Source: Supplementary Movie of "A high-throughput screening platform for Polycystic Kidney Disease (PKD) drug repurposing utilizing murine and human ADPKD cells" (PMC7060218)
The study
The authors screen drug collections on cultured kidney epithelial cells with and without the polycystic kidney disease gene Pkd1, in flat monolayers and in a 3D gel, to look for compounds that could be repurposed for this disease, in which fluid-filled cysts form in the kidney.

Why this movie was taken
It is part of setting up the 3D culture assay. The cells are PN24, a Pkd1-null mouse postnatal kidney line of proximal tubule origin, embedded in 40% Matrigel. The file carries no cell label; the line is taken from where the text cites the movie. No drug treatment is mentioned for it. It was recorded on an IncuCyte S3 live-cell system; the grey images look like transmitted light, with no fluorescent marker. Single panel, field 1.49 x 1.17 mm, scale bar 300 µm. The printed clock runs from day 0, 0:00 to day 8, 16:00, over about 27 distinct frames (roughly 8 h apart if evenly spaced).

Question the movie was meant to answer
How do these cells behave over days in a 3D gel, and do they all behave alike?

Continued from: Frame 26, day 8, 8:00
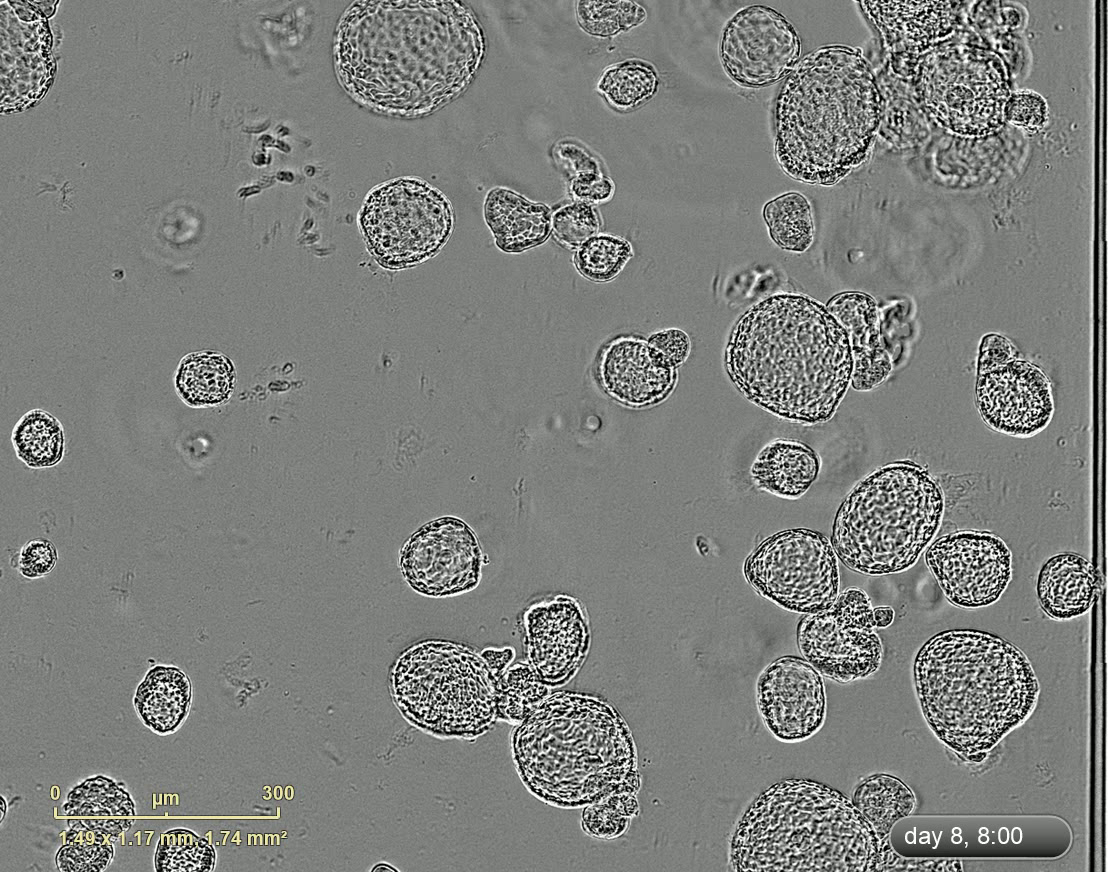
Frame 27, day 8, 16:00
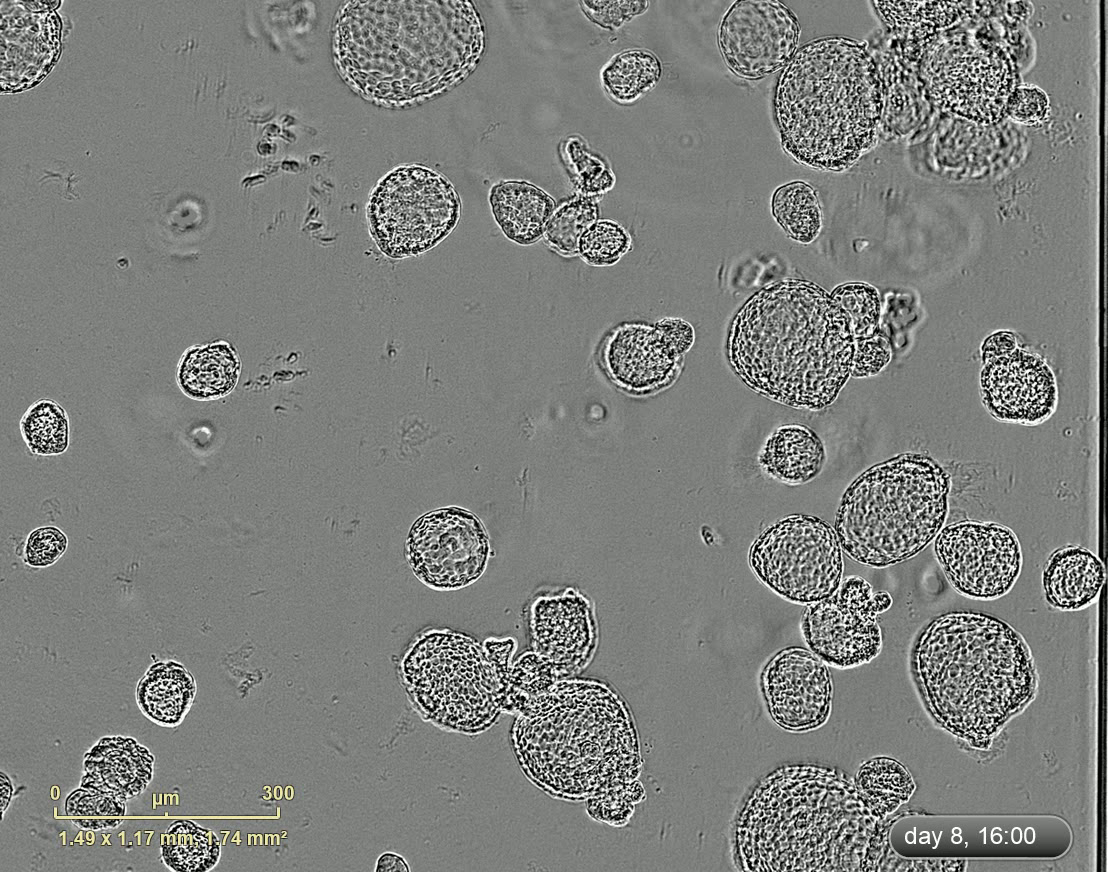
The cysts have nearly stopped enlarging over this interval, while their walls and contacts keep adjusting. The big round cyst stays at about 175 µm, so secretion may now be balanced by leakage or wall tension. Cobblestone-like cell outlines sharpen across many cysts, supporting a continuous epithelium, though focus contributes.

The contacts I described as broadening partly reverse: the two bodies beside the big round cyst round up again and the broad-based cap becomes a narrower bud, so those joins were not stable. The pear-shaped member of the chain becomes oval, and several angular spheroids smooth. The teardrop-shaped cyst instead develops a concave flank next to its tip, consistent with persistent local restraint.

One joined pair moves about 45 µm relative to nearby structures, perhaps through cell traction or locally loosened gel.

Over the whole movie, these Pkd1-null cells do not behave alike: some build large, probable fluid-filled cysts, others lobed clusters, while a few remain small and compact.

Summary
These Pkd1-null kidney epithelial cells start as rounded single cells and clumps and build multicellular structures, many of which become probable cysts. By day 0, 16:00 some founders send branched protrusions into the gel while others stay compact. By day 2, 16:00 to day 4, 0:00 most protrusive ones have withdrawn and compacted, probably as adhesion and cortical tension win over traction, and growth dominates. A pale slit, the first candidate lumen, is visible in one spheroid from day 3, 8:00, and pale centres are common by day 4, 16:00. From day 5 smooth, pale, thin-walled lobes swell while granular cell masses beside them shrink, probably feeding cells into the wall. Whole structures gain about 1.3- to 1.7-fold in volume per 8 h, which fast division could nearly match, so the case for fluid rests on the pale interiors and thin walls rather than on speed. Smaller structures follow on days 6-7. From day 6 mosaics of cell outlines support a continuous epithelial wall, sharpest at day 8, 16:00. Enlargement nearly stalls on day 8, with the largest bodies about 200 µm across, perhaps as leakage or wall tension balances secretion.

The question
The cells do not all behave alike, though many share a course: compaction, growth, then probable lumen expansion. At day 0, 0:00 founders already differ in cell number. At day 4, 16:00 small ovals sit beside large and lobed masses; at day 6, 0:00 tapered cysts, bead-like clusters and angular spheroids coexist; at day 8, 16:00 large cysts neighbour compact granular bodies. Some differences were only timing, since several slow founders later inflated. The movie answers clearly that behaviour varies, but only partly how or why: drift, focal shifts and contact between structures limit tracking, and lumens are unmarked. Without a Pkd1-expressing control, it cannot attribute any behaviour to Pkd1 loss; in other work with cAMP-raising drugs, PN24 cells grew much larger cysts than matched Pkd1-heterozygous cells (PMC9730828).

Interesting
1. Granular masses seem to be absorbed into cyst walls: the tapered cyst of day 6, 0:00 is nearly round by day 7, 8:00. Stacked cells could be a reserve that lets the wall expand before it thins. Moderately sure; rotation or overlap could mimic it. Test with mosaic nuclear labels and 3D light-sheet imaging, with secretion or division blocked separately.

2. Touching structures often keep their boundaries for a day or more, as the two largest neighbours do at day 7, 8:00. Basement membrane between them might prevent fusion. The persistent boundaries are fairly certain, the mechanism speculative. Test with laminin staining and dye injected into one lumen.

3. Early protrusions come and go within 8 h and are mostly withdrawn before pale centres become common; the founder with the earliest lasting slit had itself been protrusive at day 1, 8:00. Cells may switch from matrix traction to cell-cell adhesion, gathering neighbours first. The sequence is fairly certain; whether it is required is unknown. Test with live actin and E-cadherin reporters, timed Rac or ROCK inhibition, and a Pkd1-expressing control.

